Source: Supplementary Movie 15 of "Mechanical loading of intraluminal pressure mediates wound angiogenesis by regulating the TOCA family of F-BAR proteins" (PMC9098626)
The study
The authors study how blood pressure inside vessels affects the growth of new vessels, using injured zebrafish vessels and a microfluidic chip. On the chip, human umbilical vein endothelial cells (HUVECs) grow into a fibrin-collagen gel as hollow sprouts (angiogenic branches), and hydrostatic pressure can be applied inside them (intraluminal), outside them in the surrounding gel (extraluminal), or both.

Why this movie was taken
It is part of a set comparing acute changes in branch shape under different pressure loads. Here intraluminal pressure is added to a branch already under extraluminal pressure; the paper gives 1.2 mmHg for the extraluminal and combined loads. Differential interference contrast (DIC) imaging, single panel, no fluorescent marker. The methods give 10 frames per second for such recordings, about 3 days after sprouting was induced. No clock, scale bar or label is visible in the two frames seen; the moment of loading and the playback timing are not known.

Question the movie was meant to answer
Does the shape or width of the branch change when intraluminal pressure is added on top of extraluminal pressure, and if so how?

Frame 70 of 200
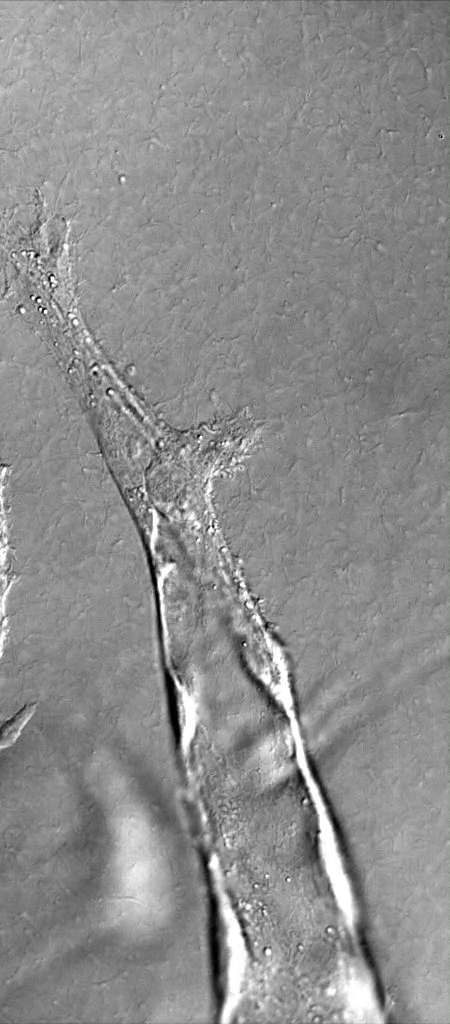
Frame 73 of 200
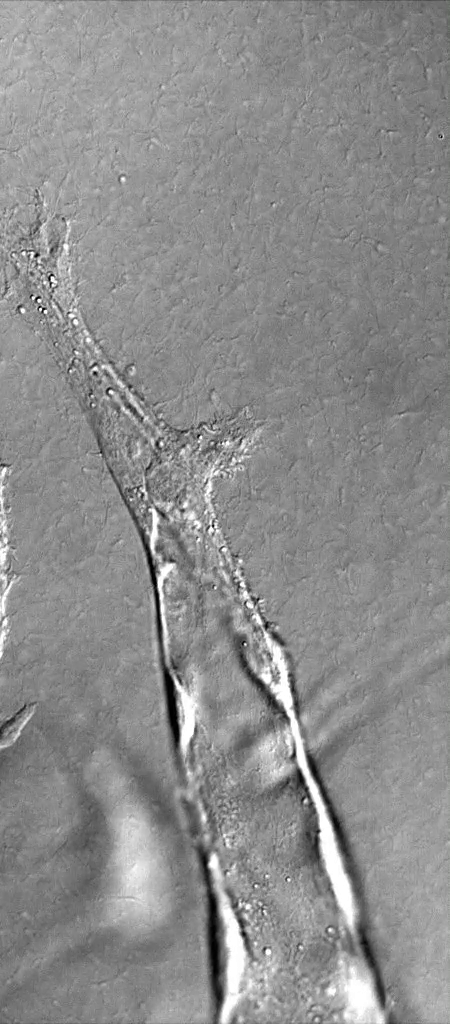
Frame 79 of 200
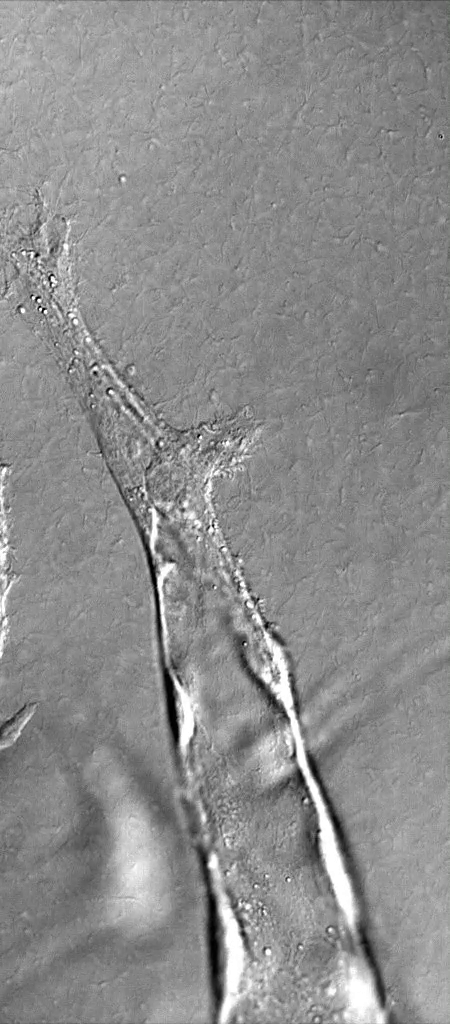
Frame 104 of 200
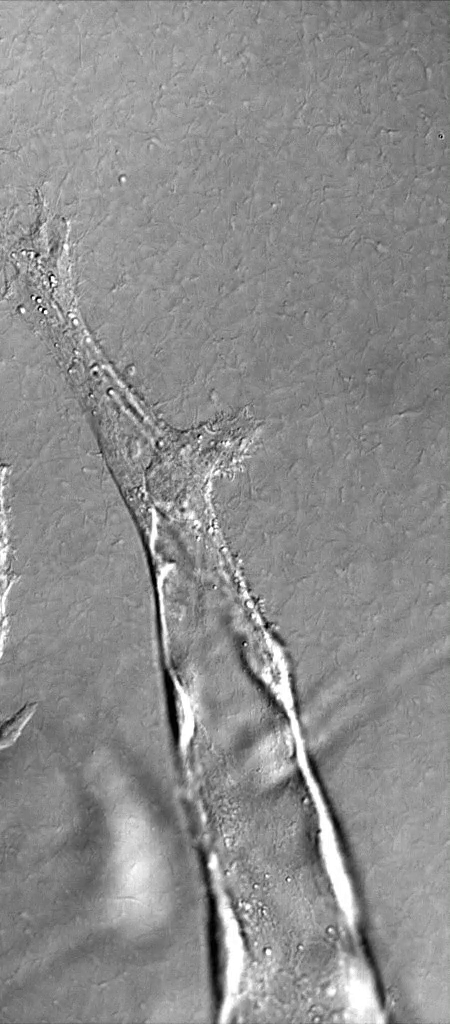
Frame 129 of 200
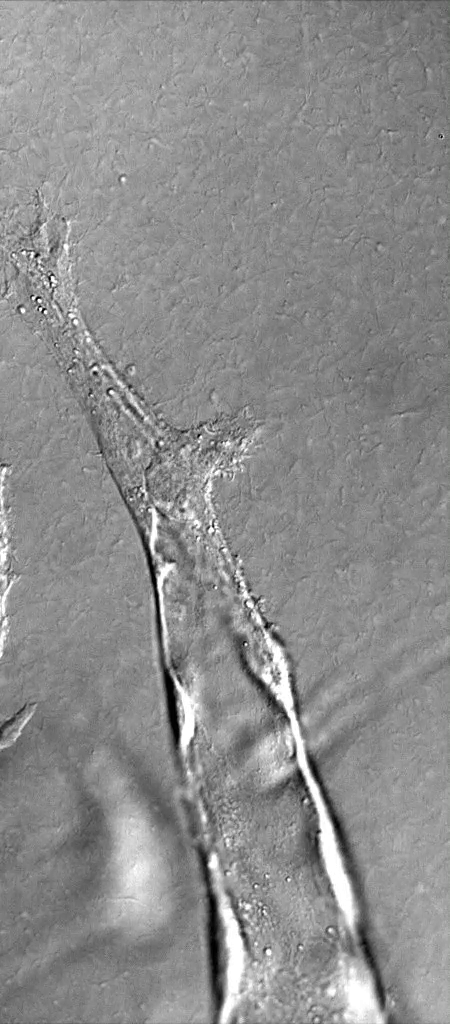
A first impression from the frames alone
A bulging wall cell flattens against the gel and then partly regains its thickness. The lumen face of this cell moves more than its gel face, so the cell thins within about a second and later recovers some thickness. The lumen gains about 5% between the facing bulges while outer width gains under 2%. The inference is that cell bodies, possibly at the nucleus, are a soft layer that takes up much of the load change. Lumen calibre and cell shape may then respond even when the vessel outline hardly changes, so outer width would underreport what the cell feels. Small rotation of the cell relative to the optical plane could give a similar look.

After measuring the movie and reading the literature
Vessel wall cell thins, recovery less certain
When pressure is added inside a vessel sprout already squeezed from outside, one bulging wall cell looks about 7% thinner within a second; it may regain part of that, but two ways of measuring the recovery disagree.

Adding pressure inside a sprout already squeezed from outside should widen it a little. The first reader saw a bulging wall cell flatten against the gel and partly recover, and proposed that cell bodies are a soft layer that takes up the load.

What cannot be settled comes first. Single-plane DIC cannot give true thickness, volume or nuclear shape. A volume-conserving ring predicts the lumen gain in 1 of 3 row blocks (4.3 px measured, 4.7 predicted), fails in 1 (4.8 against 2.2) and cannot be measured in 1. The pooled agreement hid that failure.

In this one cell and one loading event, the thinning is seen. The step starts at frame 69-70 and is mostly complete in 0.5 s. The gel face moves 1.8 px and the lower lumen face 2.6 px. Apparent thickness falls 6.8%, in 22 of 25 rows against 2 of 25 in a null window, and the edge method passes a rigid-shift and a known-thinning control. Background position and sharpness do not step. Weak points: the fringe is clipped and merges at the apex, and one edge setting found no thinning in the upper rows. Recovery is less sure. Edges give -2.6% at the end, with 13 of 25 rows still thin and 6 thicker, but registration shows almost no recovery.

The lumen gains more than the outline, so outer width alone misses part of the change here. Whether a soft cell body is needed is untested. Passive thinning of a widening wall remains my first choice at 0.55, with optical tilt or contrast at 0.30. The reverse change in the same cell under extraluminal load, 22.5 to 28.8 px (Movie 14), fits, though focus was disturbed. No other cell was tested; Movies 13 and 16 were not measurable. The cause of the relaxation is unknown; Supp. Fig. 5 gives no pressure time course.

The source paper, the nearest known work, reports stalk-cell thinning of about 7% under intraluminal pressure (Fig. 3n) and no net change from no pressure to combined load (Supp. Fig. 7f). Supp. Fig. 7d enlarges this very cell. What is left is the second-by-second course of the step from outside-only to combined load, in one cell. A labelled-membrane recording at about 1 s intervals could test the excess at the thickest part. As it stands this is a small, probably ordinary effect.

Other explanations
1. Tilt, rotation or DIC contrast change as the main cause. For: clipping, merging fringe, ambiguous upper rows, recovery differing by method. Against: 22 of 25 rows thin at peak; rigid-shift control gives zero (which does not simulate tilt); the right bulge also moves its lumen face more than its gel face (normal 1.69 vs 1.01 px at rows 678-698; 0.82 vs -0.08 at rows 700-712); background sharpness steady. Likelihood 0.30.
2. Cell body or nucleus specially soft, or briefly losing volume (first reader's soft layer). For: at rows 700-714 the lumen gain is about twice the ring prediction; the wall lower down shows only 0.2 px difference between faces. Against: those rows have the worst fringe problem and an edge-dependent outer width; a local bulge need not obey ring geometry; no nuclear or volume marker. Likelihood 0.10.
3. Active cell contraction during recovery. For: about 12 s time course. Against: outline and lumen relax together, and thickness recovery itself is not secure; no inhibitor. Likelihood 0.05.

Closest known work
Nearest: PMC9098626 (source, opened). Same chip and cells; stalk-cell thinning of about 7% with IP. Left as new: the second-by-second course in one cell for the step from EP to EP+IP, in DIC only.
PMC12304211 (opened): on-chip angiogenesis; 60 Pa added intraluminal pressure widens branches 13.6% in soft gel and not in stiffened gel. Passages read give branch diameter, not cell thickness.
PMC10503221 (opened): brain capillary EM; larger capillaries have thicker endothelium. Static comparison, no load.
PMC8019357 (opened): cyclic stretch of HUVEC vessels in fibrin; vessel strain and nuclear orientation in the passages read.
PMC12910434 (opened): HUVEC nuclei under shear keep volume and area; argues against compression of already flat nuclei. Different load.
PMC3410870 (abstract only): luminal matrix dilates the fly hindgut and flattens wall cells over development.

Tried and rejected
Pooled ring test as strong support: rejected after splitting rows (1 block passes, 1 fails, 1 not measurable). Single-level crossings on the lumen face: jumps of several px at the double fringe. Apex registration: correlation 0.88 and an implausible 5 px vertical shift. Upper lumen-face track: jumps between optima. Thickness in Movies 13 and 16: faces not separable. Focus or stage drift as the cause of the whole step: rejected by background and speck.

